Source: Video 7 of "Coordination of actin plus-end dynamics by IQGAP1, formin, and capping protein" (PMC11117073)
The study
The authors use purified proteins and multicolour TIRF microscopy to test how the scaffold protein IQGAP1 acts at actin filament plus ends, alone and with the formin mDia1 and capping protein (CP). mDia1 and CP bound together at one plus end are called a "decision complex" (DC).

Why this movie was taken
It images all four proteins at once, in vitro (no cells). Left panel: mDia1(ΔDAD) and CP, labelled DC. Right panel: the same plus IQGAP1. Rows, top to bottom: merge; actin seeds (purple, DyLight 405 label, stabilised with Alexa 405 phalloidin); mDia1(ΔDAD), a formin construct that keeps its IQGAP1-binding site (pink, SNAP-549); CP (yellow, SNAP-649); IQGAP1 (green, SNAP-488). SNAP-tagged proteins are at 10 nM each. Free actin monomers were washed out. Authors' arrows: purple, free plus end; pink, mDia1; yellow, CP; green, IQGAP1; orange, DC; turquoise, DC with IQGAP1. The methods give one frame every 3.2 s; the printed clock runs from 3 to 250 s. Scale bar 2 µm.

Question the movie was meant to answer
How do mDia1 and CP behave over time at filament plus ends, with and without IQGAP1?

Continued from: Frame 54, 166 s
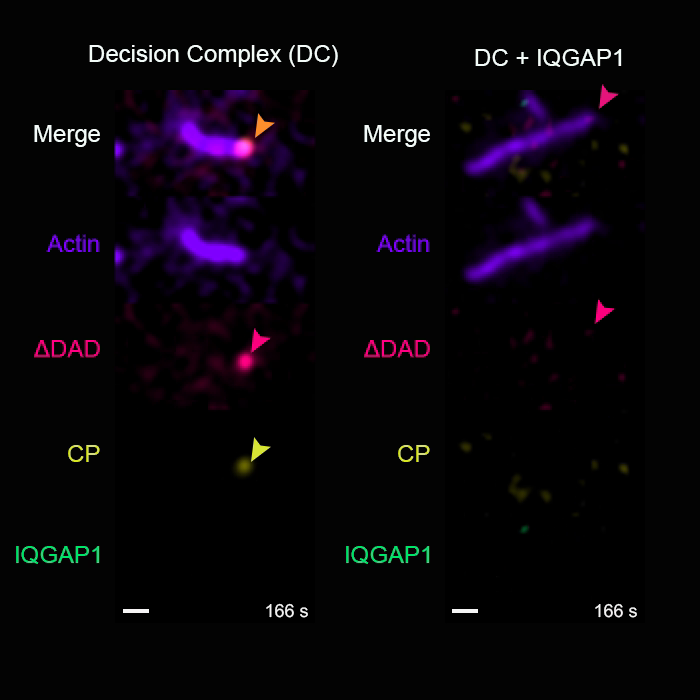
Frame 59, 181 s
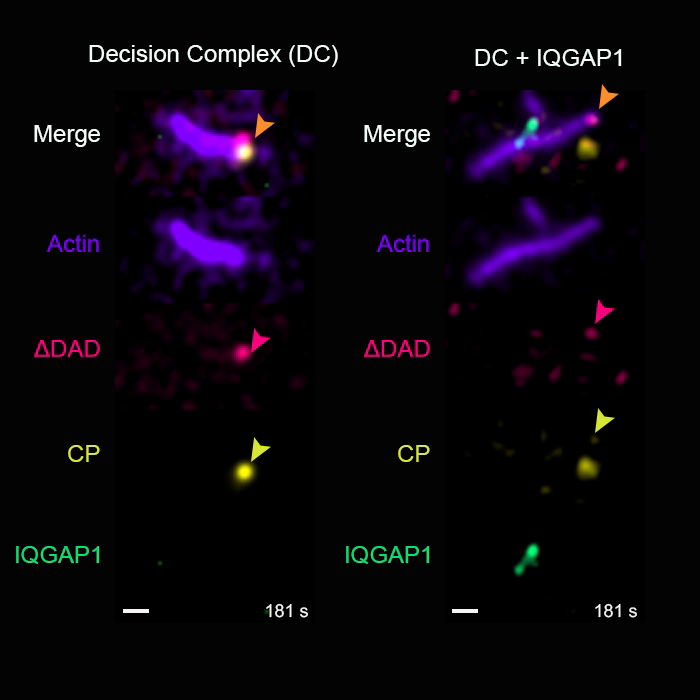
CP signal has returned to the marked plus end in the IQGAP1 reaction, beside the mDia1 that had kept it, so the contest had at best a temporary outcome. mDia1 recovers from its trace to a strong tip spot at 169 to 172 s, vanishes for one frame at 175 s, then returns. A faint CP speck already coincides with mDia1 at 169 s, is missing at 172 s, barely there at 175 s, and returns at 178 and 181 s, when the authors restore the DC marker. A new CP could have bound, which would show that the formin did not exclude it. However, other work finds that mDia1 slows CP binding about 60-fold (PMC4660058), which at 10 nM means minutes on a formin-held end. A retained CP that was dark, or CP binding during a formin absence, is therefore at least as likely, and stray protein remains possible for such faint specks. The large CP body about 2 µm away at 181 s is separate.

The authors mark IQGAP1 at the tip at 172 s, where only an extremely faint one-frame speck is visible. By 181 s IQGAP1 is strong beside the junction, again suggesting a favoured site there.

Without IQGAP1, CP is bright again from 169 s, so its dimming was not loss. mDia1 and CP separate by about 1 µm at 172 s, reunite, and part as far again at 181 s; both gaps are brief, consistent with tip motion between exposures.

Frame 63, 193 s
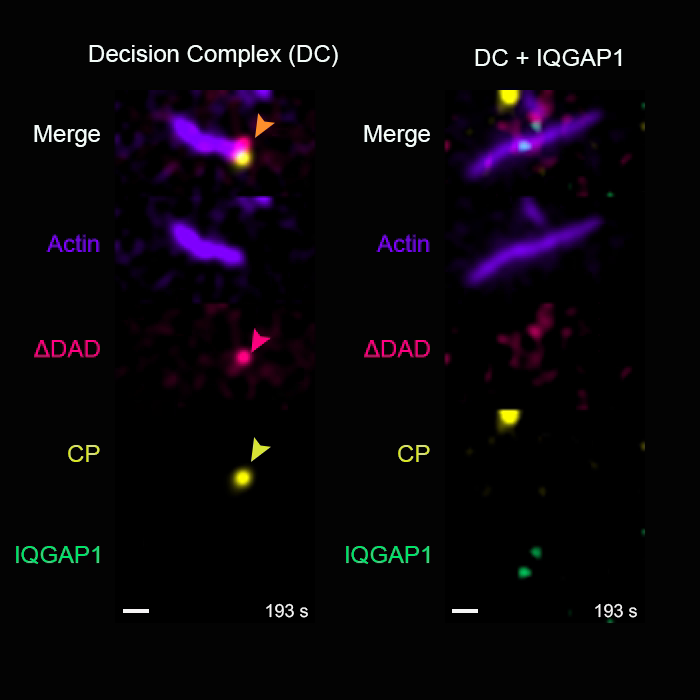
The marked plus end in the IQGAP1 reaction appears bare at 193 s, with mDia1 and CP both missing from the tip and no protein marked there. The complex first looked more convincing: CP became a distinct spot with mDia1 by 190 s, after the large CP body nearby had gone, which supports CP being back on the end. mDia1 meanwhile fell to about half between 184 and 190 s. Both partners may then have let go within one frame interval, consistent with each weakening the other's hold. However, surface-bound mDia1 also nearly vanishes at 193 s, so a single frame could be blinking or poor detection.

IQGAP1 is not seen at the tip before this loss. It fades from the junction by 187 to 190 s and returns as two spots at 193 s, so it remains beside the filaments.

Without IQGAP1, mDia1 and CP stay within about 0.5 µm from 184 to 190 s and then part by about 1 µm at 193 s, as in earlier brief separations. Both remain bright, so that complex probably endures.

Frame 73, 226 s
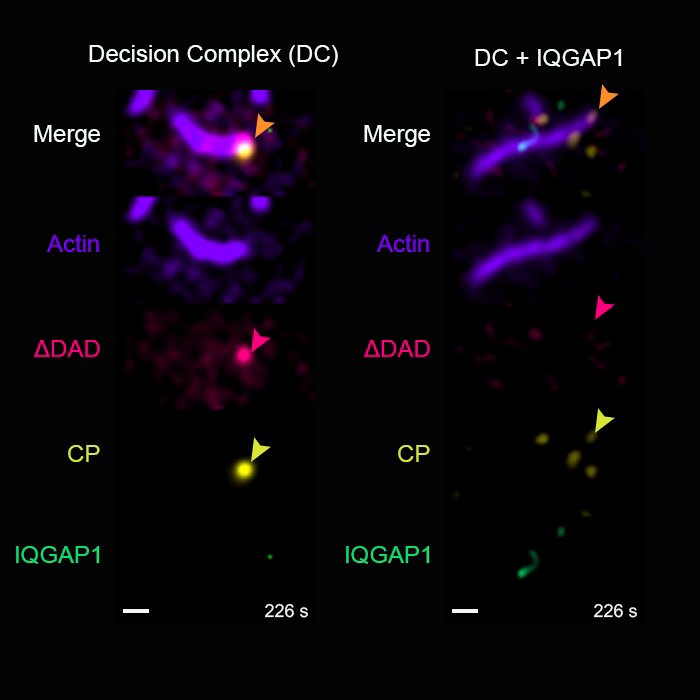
The plus end in the IQGAP1 reaction again carries mDia1 and, intermittently, CP, so it has not settled in favour of either. Both are faintly back by 196 s, one frame later, so a shared dip in signal is likelier at 193 s than both leaving together. CP is then missing at 208, 211, 214 and 217 s, its second gap of four frames, and the authors mark mDia1 alone. mDia1 brightens at 202 s, is only a trace at 211 and 214 s, and is not distinguishable at 217 s, when the end looks bare. mDia1 is clear again at 220 s, with CP as a small tip spot, then almost absent at 223 to 226 s while CP stays. The partners may be taking turns on the end, but both are near the detection limit, and blinking or nearby stray CP could mimic exchange.

IQGAP1 is not visible at this tip. It mostly stays by the junction, stretching between the two filaments at 226 s, which fits side binding or crosslinking.

Without IQGAP1, CP disappears for one frame at 202 s beside strong mDia1 but is bright again by 208 s, so a blink is likelier than lasting release. This complex endures.

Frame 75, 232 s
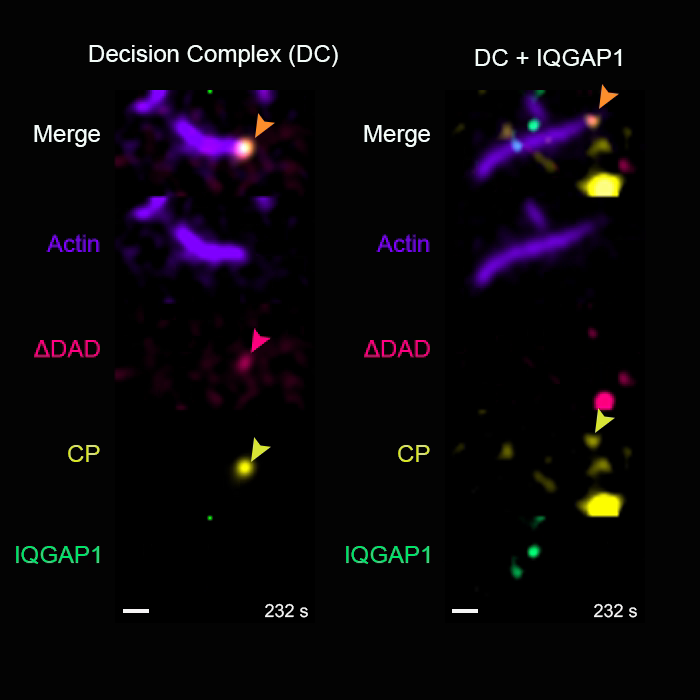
MDia1 and CP coincide again at the plus end in the IQGAP1 reaction, so the contest is still open. At 229 s mDia1 is not distinguishable there and CP is only a faint streak, but by 232 s both form small tip spots. Such a fast joint return fits retained proteins flickering near the detection limit better than two fresh bindings, though the formin could have left and been replaced. The authors keep the DC marker throughout, although the separate mDia1 marker is missing at 232 s. A large body carrying both CP and mDia1 signal appears about 5 µm away, most likely another passing aggregate.

IQGAP1 stays off this tip. Its curved signal breaks into patches at 229 s and then compact spots on both filaments beside the junction, consistent with side binding that rearranges or exchanges.

Without IQGAP1, CP is steady and mDia1 dims at 232 s but remains beside it; similar dips have recovered, so this is not evidence of release.

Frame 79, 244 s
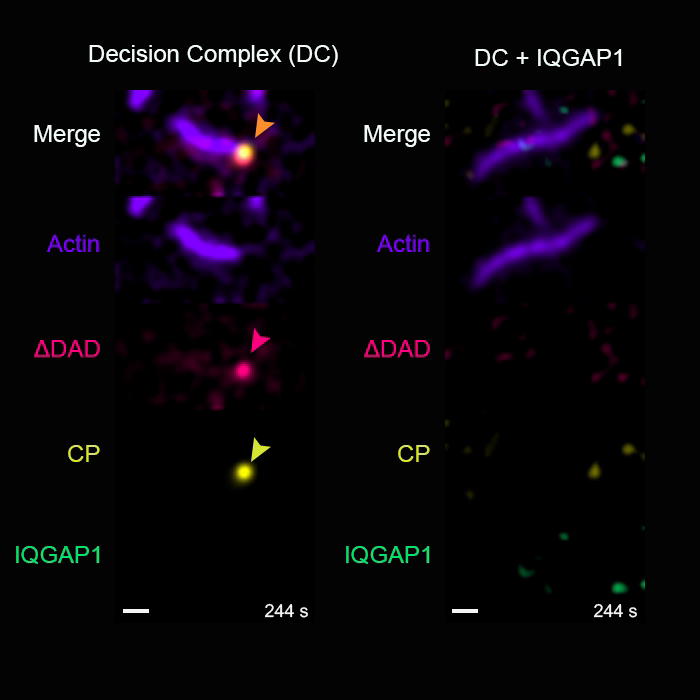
The plus end in the IQGAP1 reaction has probably lost CP, and mDia1 is barely holding on if it is there at all. At 235 s CP is still a clear tip spot with faint mDia1, but from 238 to 244 s CP is missing in three successive frames and no protein is marked by the authors. mDia1 leaves a weak trace at the tip at 238 s, nothing at 241 s and a weaker trace at 244 s. The 238 s trace stands slightly above most background specks, so the formin may linger. Bright stray mDia1 and CP are visible at 238 and 241 s, so total loss of sensitivity is unlikely. Loss of both would fit two antagonists loosening each other's hold, but this end has recovered from comparable gaps, so bleaching or blinking remains possible. The nearest CP at 244 s lies over 2 µm off the end.

IQGAP1 stays near the junction, fading by 244 s, and does not visibly visit this tip before the loss. The authors' wider work reports that IQGAP1 promotes turnover of decision complexes, but the cause here is unproven.

Without IQGAP1, mDia1 recovers beside steady CP, so its dip at 232 s was not release and that complex persists.

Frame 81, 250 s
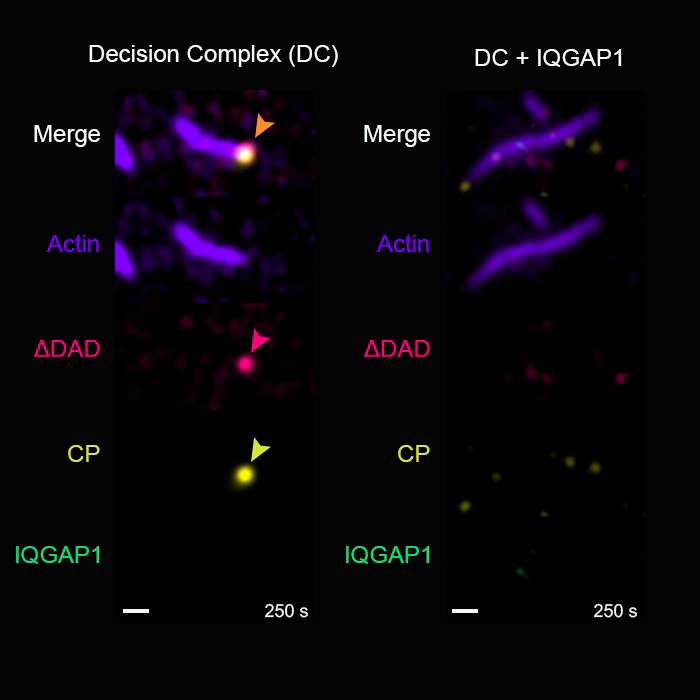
The plus end in the IQGAP1 reaction looks free at the end of the movie, which strengthens the case that its decision complex has come apart. CP has now been missing there for five frames, from 238 s, slightly longer than its two earlier four-frame gaps, while CP spots remain visible elsewhere. mDia1 leaves a weak streak over the last stretch of actin at 247 s, gone by 250 s, so formin contact may have continued until then but a lasting hold is not supported. This loss is still provisional. Published rates would refill a truly free end within seconds at 10 nM CP and mDia1 (PMC4660058), so an end that looks empty for this long could carry unlabelled or bleached protein, or less protein may be active. The CP spot by the filament's opposite end is probably stray protein, since CP does not cap minus ends.

IQGAP1 flares between the two filaments at 247 s and fades to a speck by 250 s, without visibly touching the plus end.

Without IQGAP1, CP dims and recovers beside steady mDia1, so that complex lasts the whole movie. The contrast fits faster turnover with IQGAP1, but one filament per condition cannot establish it, nor how IQGAP1 would act.

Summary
MDia1 and CP compete for the actin plus end but can share it as a decision complex, each weakening the other's hold. Seeds are stabilised and monomers washed out, so the readout is residence time rather than growth.

Without IQGAP1, both proteins remain at one tethered plus end from 3 to 250 s. mDia1 at 42 s, and CP at 117 and 202 s, vanish for one frame and return, fitting blinking. Separations of up to about 1 µm also reverse, fitting tip motion.

With IQGAP1, the complex starts as mDia1 plus CP. IQGAP1 joins the tip by 6 s and stays until about 78 s with one-frame absences (15, 36 and 63 s), without visibly expelling either partner. After that it is not clearly seen there; the authors mark it at 111 and 172 s, where only faint specks are visible. mDia1 and CP persist with deep flickering. CP is missing from 157 to 166 s while mDia1 remains, and returns as a faint, intermittent signal from 169 s. Both disappear for one frame at 193 s and are back by 196 s. CP is missing again from 208 to 217 s, and from 238 s to the end. Weak mDia1 traces last until 247 s, and by 250 s the end looks free.

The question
The movie answers this partly. Without IQGAP1, mDia1 and CP co-occupy the plus end throughout, so this complex lasts at least about 247 s (3, 48, 114, 181 and 250 s). With IQGAP1, the end changes partners: IQGAP1 joins at 6 s, CP is absent for several frames around 157 and 208 s, and CP and then mDia1 are gone between 238 and 250 s. The contrast is in the direction of the authors' wider finding that IQGAP1 promotes decision-complex turnover. However, decision complexes without IQGAP1 last about 170 to 200 s on average in other work (PMC4660045), so a single complex lasting past 247 s and another first losing CP at 157 s could both arise by chance. Signals are weaker with IQGAP1, and no clear IQGAP1 is at the tip when partners leave. Causation, mechanism and rates remain unproven.

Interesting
1. CP's first prolonged absence begins about 80 s after IQGAP1's last clear tip visit. IQGAP1 might leave the complex weakened, act through unseen molecules, or be unrelated. Confidence is low. Washing out free IQGAP1 after a tip visit and measuring CP and mDia1 lifetimes across many ends would test this.

2. IQGAP1 keeps returning to the same few places near the junction of two filaments (3, 48, 114 and 181 s). The most persistent one lies in the angle between the filaments, about 1 µm from each, rather than on the crossing itself. That could be IQGAP1 bridging the two, a favoured side-binding site, or IQGAP1 stuck to the surface. I am fairly sure of the recurrence, much less of crosslinking. Moving the filaments with flow, and a mutant defective in crosslinking, would help.

3. CP returns faster than expected to an end that mDia1 appears to hold: within one frame at 51 s and within about 12 s at 169 s. Other work finds that mDia1 slows CP binding about 60-fold (PMC4660058), which at 10 nM means minutes. Most returns are therefore probably the same CP flickering, unless the formin had briefly left or IQGAP1 speeds CP binding. I am fairly confident about the one-frame gaps, less about the longer ones. Replacing free CP with a second-colour CP mid-movie would separate return from replacement.

